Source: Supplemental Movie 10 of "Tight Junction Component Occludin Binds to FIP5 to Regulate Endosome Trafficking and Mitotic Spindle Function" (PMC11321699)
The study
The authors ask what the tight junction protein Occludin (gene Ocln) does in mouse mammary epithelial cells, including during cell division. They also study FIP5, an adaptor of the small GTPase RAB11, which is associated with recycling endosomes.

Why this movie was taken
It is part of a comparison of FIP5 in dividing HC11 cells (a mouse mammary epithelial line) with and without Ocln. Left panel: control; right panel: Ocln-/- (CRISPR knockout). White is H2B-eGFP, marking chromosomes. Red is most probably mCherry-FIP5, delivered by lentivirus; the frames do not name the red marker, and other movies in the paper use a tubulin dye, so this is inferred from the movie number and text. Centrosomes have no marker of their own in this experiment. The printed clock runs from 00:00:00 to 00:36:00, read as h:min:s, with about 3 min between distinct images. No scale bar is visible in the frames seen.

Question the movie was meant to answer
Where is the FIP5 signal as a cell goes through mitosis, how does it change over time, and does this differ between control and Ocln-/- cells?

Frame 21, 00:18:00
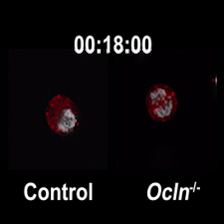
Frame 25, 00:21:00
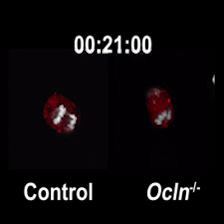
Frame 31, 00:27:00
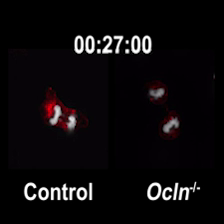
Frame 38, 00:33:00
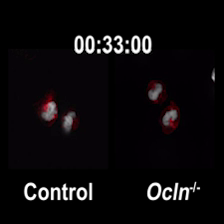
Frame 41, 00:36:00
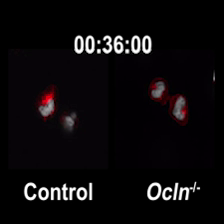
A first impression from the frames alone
FIP5 gathers at the presumed pole abruptly in control, but late and weakly after Occludin loss despite earlier cytokinesis. Frames: control FIP5 is dispersed at 24 min. By 27 min, with the furrow only starting, it is concentrated behind one chromosome set, and it persists as a cap to 36 min. The Ocln-/- cell already has separated daughters at 27 min, yet shows only rims and small spots. Compact clusters appear in one daughter at 33 min and in both at 36 min, smaller and dimmer than the control cap. Because Ocln-/- is ahead in division, an earlier stage cannot explain its late clustering. Established: RAB11 endosomes are carried along microtubules to centrosomes. Inference: Occludin may help load FIP5 endosomes onto minus-end transport, hold them at the pole, or switch FIP5 back onto membranes at mitotic exit. One cell per condition, single plane, unknown expression.

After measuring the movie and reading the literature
FIP5 gathers later without Occludin: already published
The FIP5 signal packs beside the nucleus about 6-9 minutes later in the one Occludin-lacking cell than in the one control cell shown, but these are the very two cells the authors print and arrow in Figure 7, and in another movie a cell that has Occludin also pinches in two before its FIP5 gathers.

The tests that would show cause (many cells, whole volumes, a centrosome marker, Occludin rescue) cannot be run from these files, and the one related test available went against the first reader's argument.

When a cell enters mitosis its recycling endosomes scatter, and as it exits they gather again near the centrosomes. The reader saw FIP5, a RAB11 adaptor, do this abruptly in one control cell and late and weakly in one Occludin-null cell.

The pixels bear out the timing. With chromosome signal removed, the brightest control patch rises from 71 to 177 between 24 and 27 min (2.2 to 4.3 times the cell mean). In the null cell it is 45 at 27 min and 96 at 36 min. Clusters beside the nucleus appear in one null daughter at 33 min and both at 36 min, although this cell furrowed about 3 min earlier. Timing survives changes of patch size, subtraction and mask. Brightness is less secure: the smallest patch gives 4.7 against 5.0 at 30 min.

Several measurements weaken the contrast. The control polar half already held 54% of red before the jump and 59% after. Only one of two control daughters has a cap. The cap nearly halves and doubles again by 36 min, and the null cell loses 63% of its in-plane red between 21 and 27 min.

The key argument was that the null cell, ahead in division, should not be late. Movie 7 shows FIP5 in a cell with Occludin, indeed with added tagged Occludin. Its furrow is clear by clock 27, yet the two polar shares total only 0.41-0.52 until 33 and reach 0.80 at 48. So clustering follows cytokinesis, gradually, in one of two cells with Occludin. Movie 7's printed clock may be off, and tagging may alter timing. In Movie 11, a null cell dividing abnormally, no polar cluster forms.

The source paper reports the finding outright. Figure 7A-B''' shows these same two cells with arrowheads on the same clusters, and its text and panels D-E give about 12 vs 17 min and 94.4% vs 73.9% of cells. Its SD bars overlap. Figure S7 covers only the reverse test. Late-mitotic gathering of RAB11 endosomes at centrosomes, one pole brighter, was known for FIP3 in HeLa cells.

Best account: ordinary mitotic-exit regathering, seen in 3 of 4 FIP5 cells, on average slower without Occludin by the authors' data. Cell variation and focal plane probably add to the difference between these two cells. How Occludin would act is untested. Nothing beyond the paper is established here.

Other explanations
1) Ordinary cell-to-cell variation, 0.4 as main cause of the difference between these two cells. FOR: Movie 7, with Occludin present and overexpressed: sets split near clock 15, furrow obvious by 27, and the two polar shares together are 0.41-0.52 from 24 to 33 min, 0.61 at 36, 0.70 at 39, 0.80 at 48 (three red definitions agree on the trend). The upper pole alone is 0.20-0.25 at 24-33 and 0.57 at 48; the lower reaches 0.41 at 39. So clustering there is gradual and follows cytokinesis. AGAINST: tagged OCLN may alter timing; its printed clock fits poorly with Figure 5's labels (-4, 0, 6, 20), so minutes are uncertain though the order is not; rising total red also shows display or plane changes.
2) Focus and geometry, 0.3 as a major contributor to 'weak' and 'late'. FOR: 63% loss of KO in-plane red, twofold control swings, H2B sets 15 px apart in control vs 31 px in KO at 24 min (tilted control spindle is an inference). AGAINST: KO H2B edge sharpness steady (0.27-0.34); clusters appear in both KO daughters.
3) Expression or display scaling, 0.2 for brightness. FOR: lentiviral expression, unknown contrast, and the near-equal 3x3 ratio at 30 min. AGAINST: ratios, which remove linear scaling, still differ at 36 min.
4) Centrosome-age asymmetry, 0.15 for the single control cap. FOR: reported in HeLa. AGAINST: the sister leaves focus.

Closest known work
Nearest: PMC11321699 (the source, opened): same cells, same claim, plotted. What is left as new is only cluster brightness and timing relative to the furrow, from 1 vs 1 cells, with Movie 7 against the second. PMC8933627 (opened in part): GFP-FIP3/Rab11 endosomes collect at HeLa centrosomes in anaphase and increase through cytokinesis, one pole brighter; differs in FIP3, no Occludin. PMC3310825 (opened in part): FIP3 goes from cytosol to centrosomal membranes from metaphase/anaphase to telophase with dephosphorylation; differs in FIP3, HeLa. PMC13475681 (search abstract only): unequal inheritance of recycling endosomes by centrosome age.

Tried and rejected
Raw red channel: H2B appears in it. Repeated frames: only hold images on screen. Saturation: negligible. H2B sharpness as focus test: not decisive. Anaphase alignment by H2B: control at 18 min is tilted or face-on, so onset is uncertain by about 3 min. Patch size, subtraction and mask varied: timing stable, brightness gap smaller with 3x3. Movie 11 by the same measure: ratio 1.7-3.1 from frame 9 on, while two earlier images (frames 2 and 6, nucleus not yet rounded up) give 3.9 and 4.4, so the ratio is not specific for a polar cap. Claim that KO being ahead in division makes its lateness special: rejected by Movie 7.

